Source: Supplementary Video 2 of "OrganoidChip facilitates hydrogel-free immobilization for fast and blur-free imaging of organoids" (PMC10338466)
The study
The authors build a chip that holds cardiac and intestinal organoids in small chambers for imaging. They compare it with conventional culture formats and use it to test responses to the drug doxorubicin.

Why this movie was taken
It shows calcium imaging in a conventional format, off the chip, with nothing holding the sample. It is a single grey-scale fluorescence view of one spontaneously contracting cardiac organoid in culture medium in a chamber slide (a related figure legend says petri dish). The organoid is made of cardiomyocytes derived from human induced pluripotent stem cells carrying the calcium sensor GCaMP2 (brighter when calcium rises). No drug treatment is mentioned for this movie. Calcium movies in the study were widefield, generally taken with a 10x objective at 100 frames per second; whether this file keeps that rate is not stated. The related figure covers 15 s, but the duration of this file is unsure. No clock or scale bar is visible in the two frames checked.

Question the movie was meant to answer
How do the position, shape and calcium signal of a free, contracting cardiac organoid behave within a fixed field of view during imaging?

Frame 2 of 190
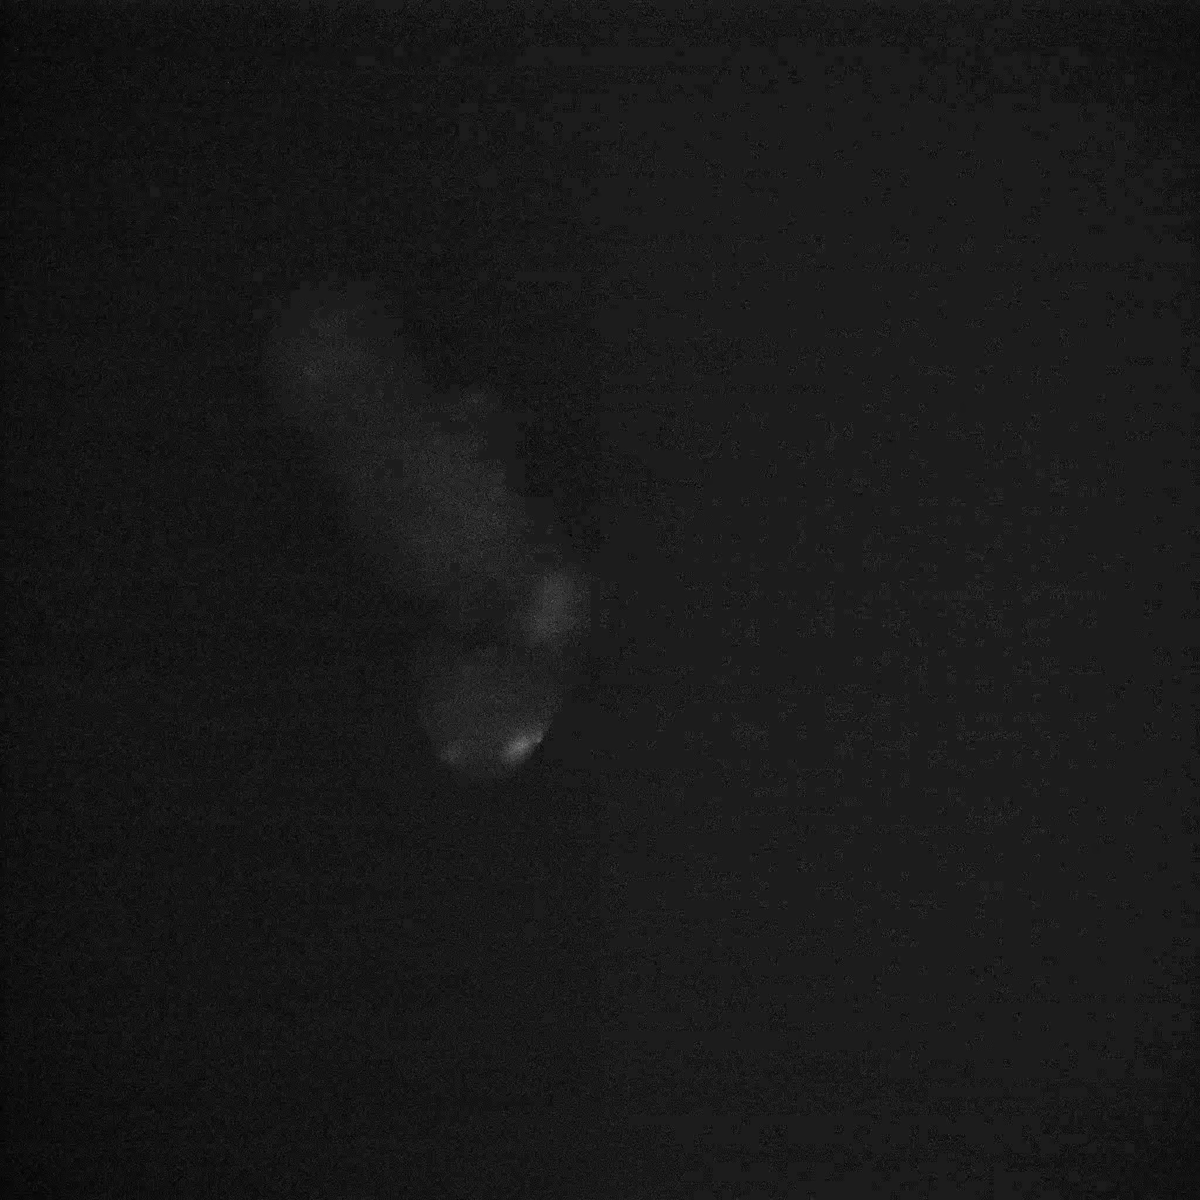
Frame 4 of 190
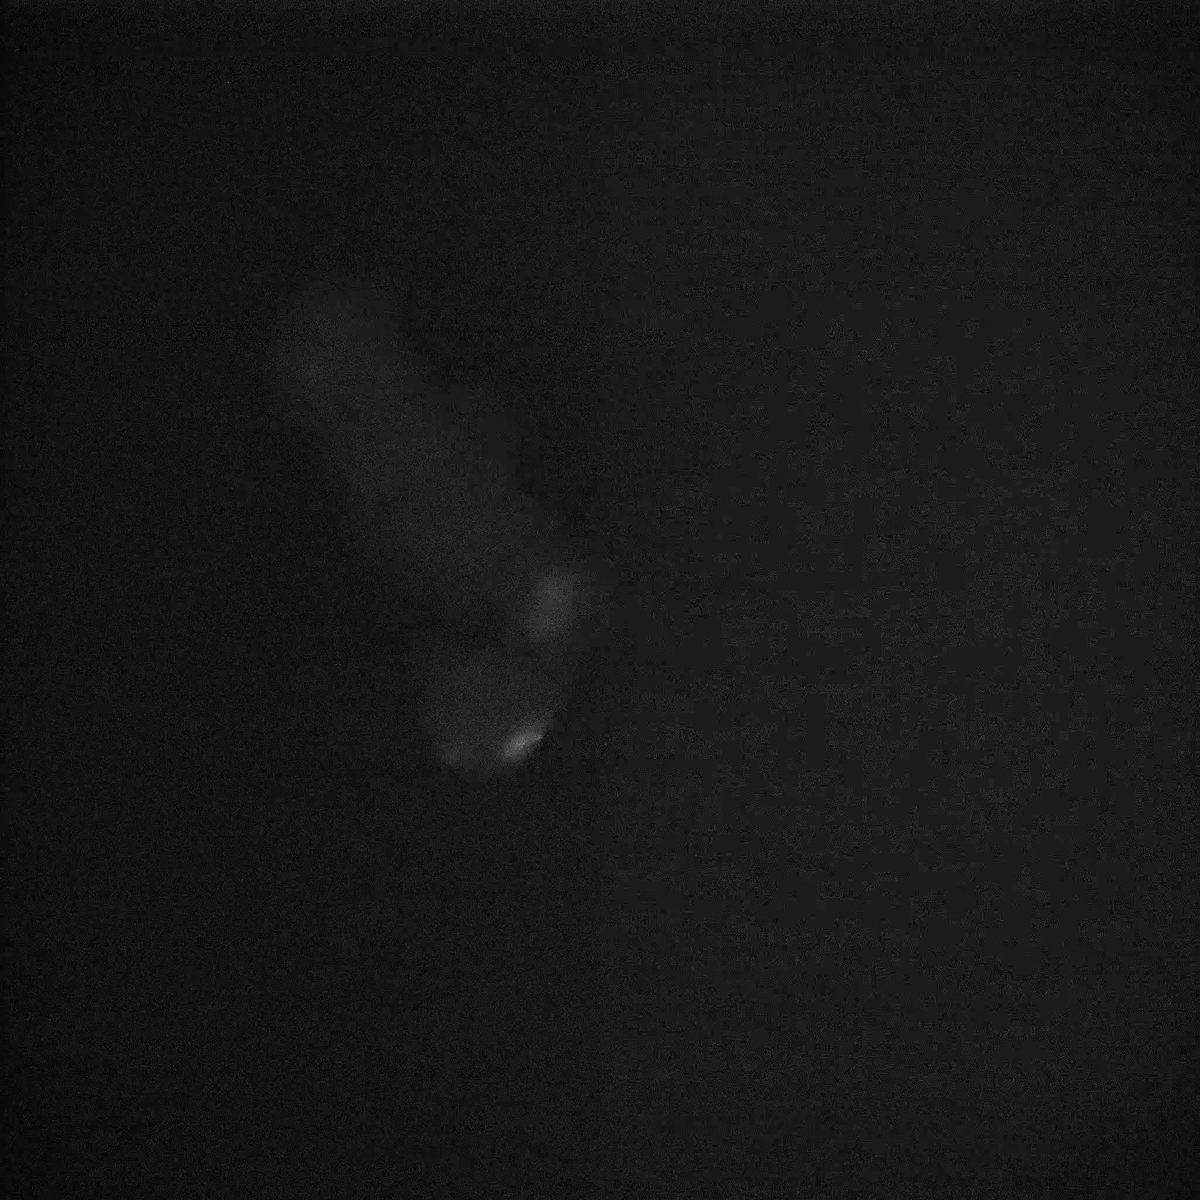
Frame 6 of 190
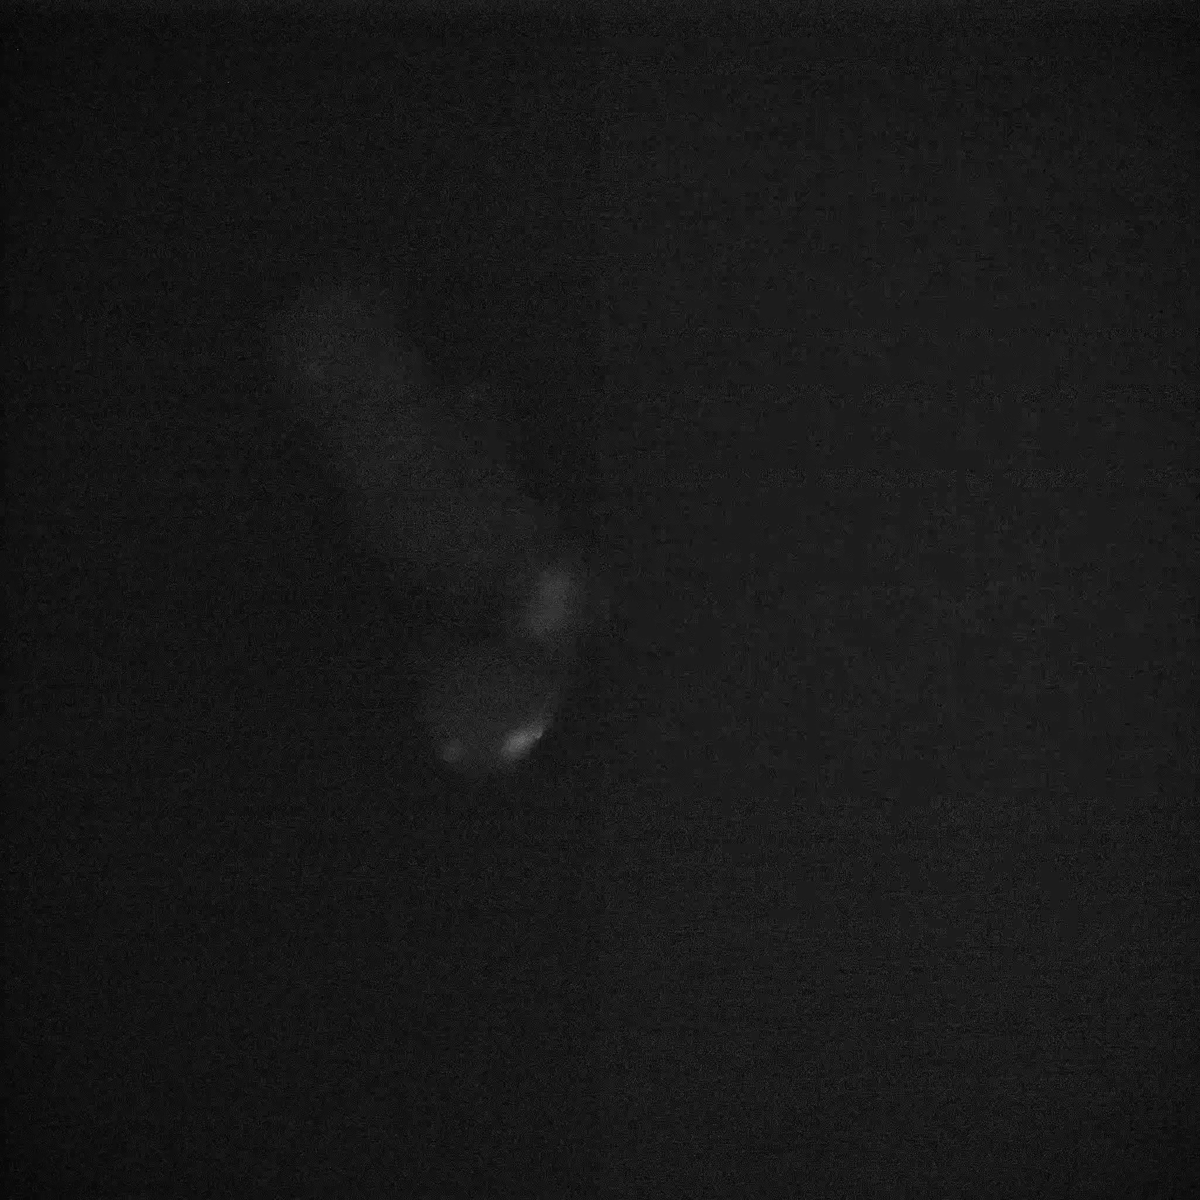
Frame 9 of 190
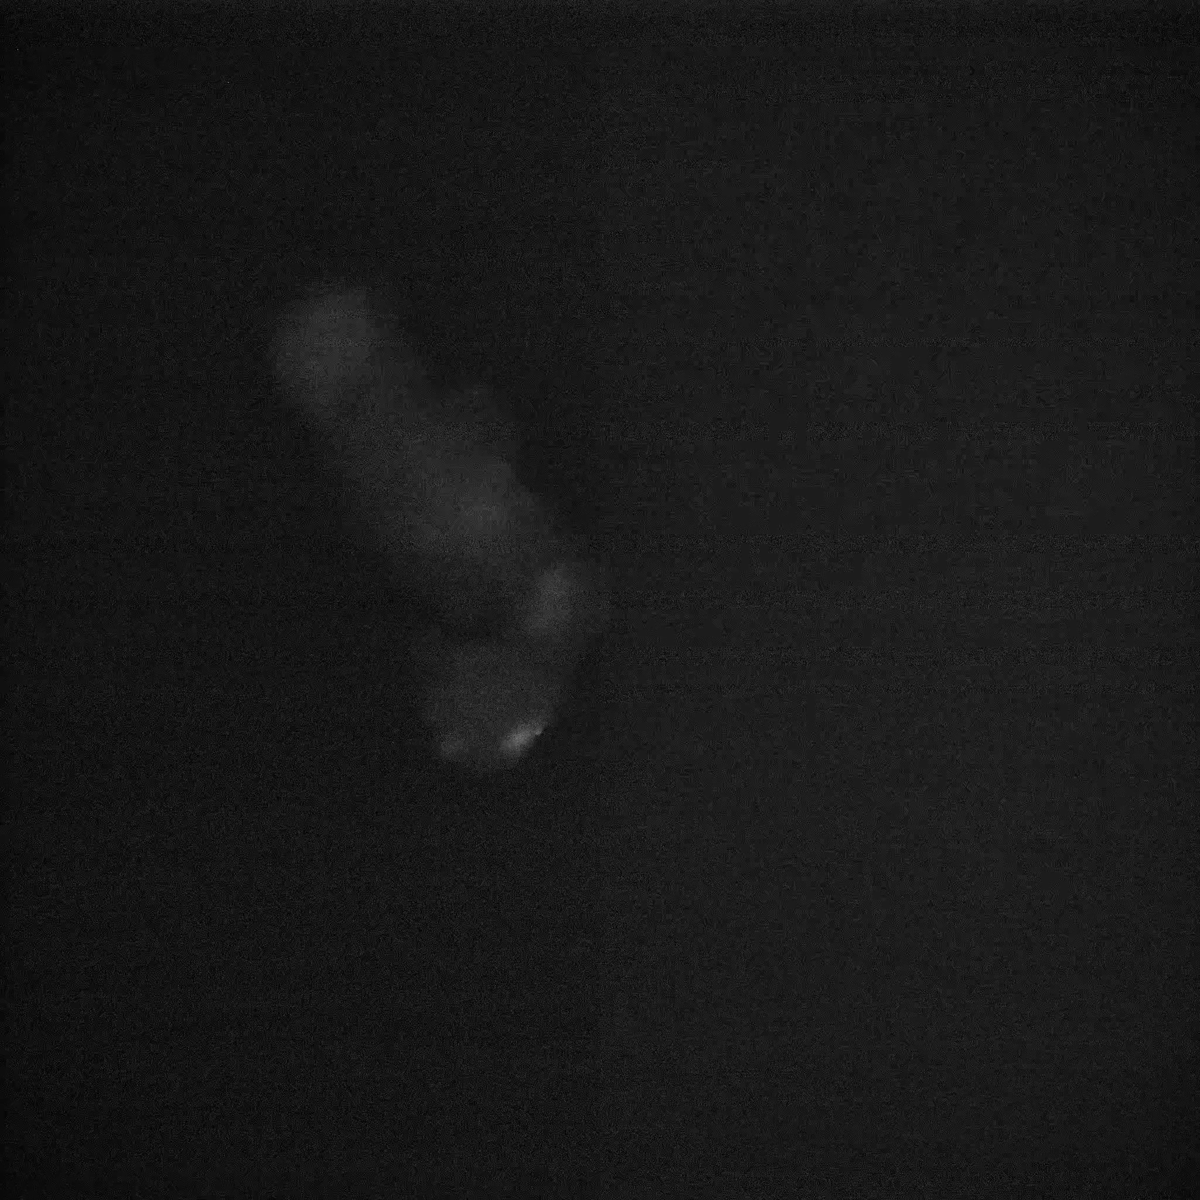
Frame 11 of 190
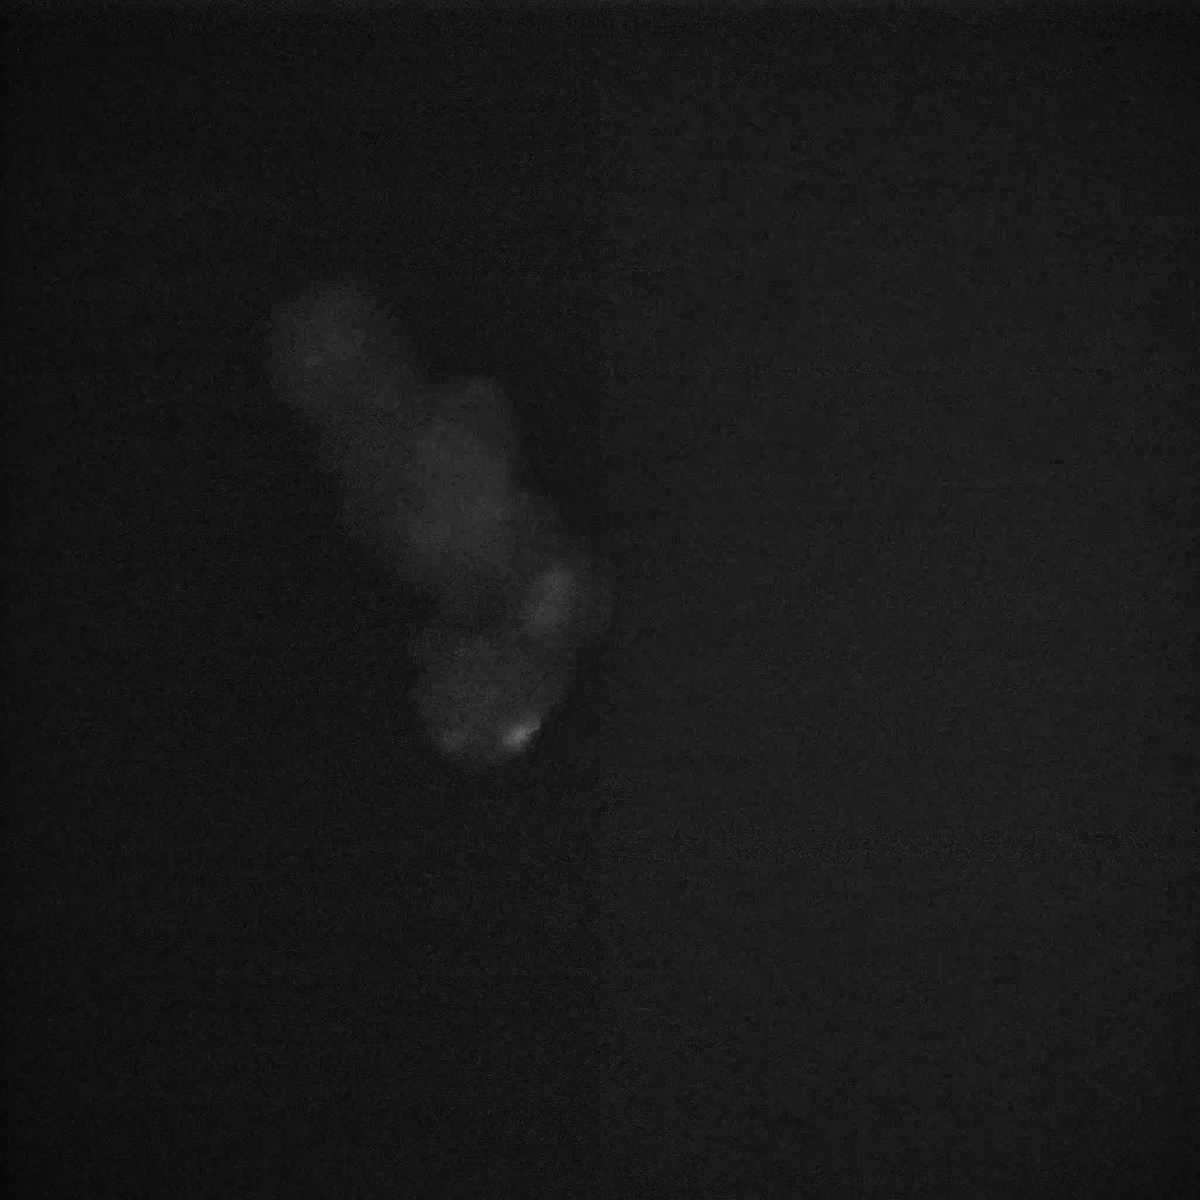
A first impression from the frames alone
The free organoid travels almost exactly along one axis of the camera, which revives slide or stage drift as a cause. Comparing frames 2 and 190, the far end and the lobe's edge patch both move nearly a fifth of the field's width along one image axis, but only about a hundredth or less across it. The path therefore lies within a few degrees of the frame edge, and the kymograph trace is nearly straight. Medium flow or self-propulsion has no reason to follow a camera axis, whereas a stage or sliding slide often does. The notes set stage drift aside because the organoid turns by about 3 degrees and shifts at each beat, but tissue carried on a moving slide could also turn or roll slightly. The match could still be chance, or flow along the wall of a chamber aligned with the camera. This matters because instrument drift would say nothing about organoid behaviour in a free format.

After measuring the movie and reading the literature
Organoid's straight path does not prove stage drift
One free beating heart organoid glided almost exactly along one camera axis while slowly turning, and in one sister movie an organoid drifting past a fixed wall was just as axis-aligned, so a straight path is weak evidence that the microscope stage moved, although stage movement could not be ruled out directly.

What cannot be settled comes first: this movie holds no mark that can be shown to be fixed to the slide, so stage drift is neither proved nor directly excluded.

The travel is real. In this one organoid, two bright patches move 220-223 px up the image and only 0-11 px sideways, at a nearly constant 1.18 px per frame. All four of four matched regions head within about 3 degrees of the camera axis, and their mean within half a degree. Taking 15 s from Fig. 1b and an inferred 0.65 um pixel, that is 9-10 um/s.

The reader took the alignment as a sign of a moving stage. Two findings weaken this. The tissue turns by about 3.3 degrees, in region matching and in a silhouette fit. A translating stage does not rotate its sample, although tissue rolling on a moving slide might, and an 8% loss of outlined area leaves room for roll. Second, in the one other free-organoid movie, Video 1, the chamber wall stays still (0 px in 11 of 11 samples) while the organoid drifts 1.3 degrees from the same axis and 61 of 139 tracked specks move at varied headings. Motion in the medium can therefore follow the camera axis.

A direct test was tried. Two of 20 marks in the opening brightfield frame have faint static counterparts in the fluorescence. On the glass, they would refute stage drift; but camera dust recurs in Videos 1 and 3 and they may be dust. In the empty right half no clear mark travels with the organoid, where a planted shadow would show at 9.5 SD. One minimum of about 5 SD at the border of that area was not resolved.

The paper says the organoid propels itself, citing bursts after contractions. The edge patch does jump with each upstroke, yet still moves at 71-78% of its mean speed in mid-cycle; the second patch (46% and 104%, large errors) cannot confirm this. Since tissue this small cannot coast, a steady carrier such as flow is plausible, but it is inference.

I put movement relative to the slide, mainly by flow, at 60%, self-propulsion at 20% and stage drift at 15%. Fig. 1b already shows the displacement; only the heading and rotation are added. Interest is low.

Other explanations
1. Stage or slide translation during the movie, about 15%. For: straight, near-constant velocity, mean heading 0.5 degrees off axis; steady motion between beats; no identified slide-fixed mark excludes it. Against: rotation; no clear co-moving mark; 9-10 um/s creep is unlikely for a positioning stage unless commanded (established knowledge, not measured); if the static marks are on the glass it is refuted.
2. Self-propulsion ('swimming', the paper's reading) as the main cause, about 20%. For: the edge patch jumps at each upstroke (beat average over 19 peaks). Against: edge velocity in the two mid-cycle bins is 71-78% of the mean, and coasting is impossible at Re about 0.004 (inference). But this rests on 1 of 2 patches: the neck patch gives 46% and 104%, with errors of about 30% of the mean, and relaxation strokes confound both.
3. Chance is a reason for the heading, not a separate cause: within 2.5 degrees of any of four axis directions, about 6%; within 0.5 degrees, about 1% (post hoc).
4. Display or encoding artefact, under 5%: vignette, seam and marks stay put, no identical consecutive frames.

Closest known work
Nearest: PMC10338466 (source, opened in passages): same organoid and displacement, attributed to self-propulsion. What is left as new here is only the measured heading and rotation, and the unexcluded alternatives.
PMC5618030 (opened in passages): cardiac organoids immobilised in fibrin-gelatin hydrogel for beat tracking; same problem, no measured travel in the passages read.
PMC8015192 (opened in passages): plate inserts restricting brain-organoid movement; no beating tissue or drift-cause test in the passages read.
PMC8655078 and PMC11831467 (abstracts only): brightfield-based stage-drift correction, not organoids.
Eight-odd searches for self-propelled cardiac tissue, biohybrid swimmers and convection drift gave no closer case; the index is partial.

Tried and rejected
- Velocity-space speck search: strongest hits at or near the organoid mask, not used.
- Static marks as proof of a still slide: downgraded because of shared optical dust.
- Looking for the (582,480) mark in Videos 1 and 3: hidden under the organoid in Video 3, not evident in Video 1. Dust may differ by date; not decisive.
- Shadow depth against brightness: deeper when brighter, which fits both glass debris and dust.
- Gradient velocities gave -0.10 to -0.82 against the known -1.18; rejected.
- Video 1 'stuck' marks as slide fiducials: several are dust. A wall speck track failed (correlation down to 0.52). Only the wall profile was kept. The Video 1 organoid match fell to a correlation of 0.68. The speck tracker searched mainly in the flow direction, so its speed spread is approximate.

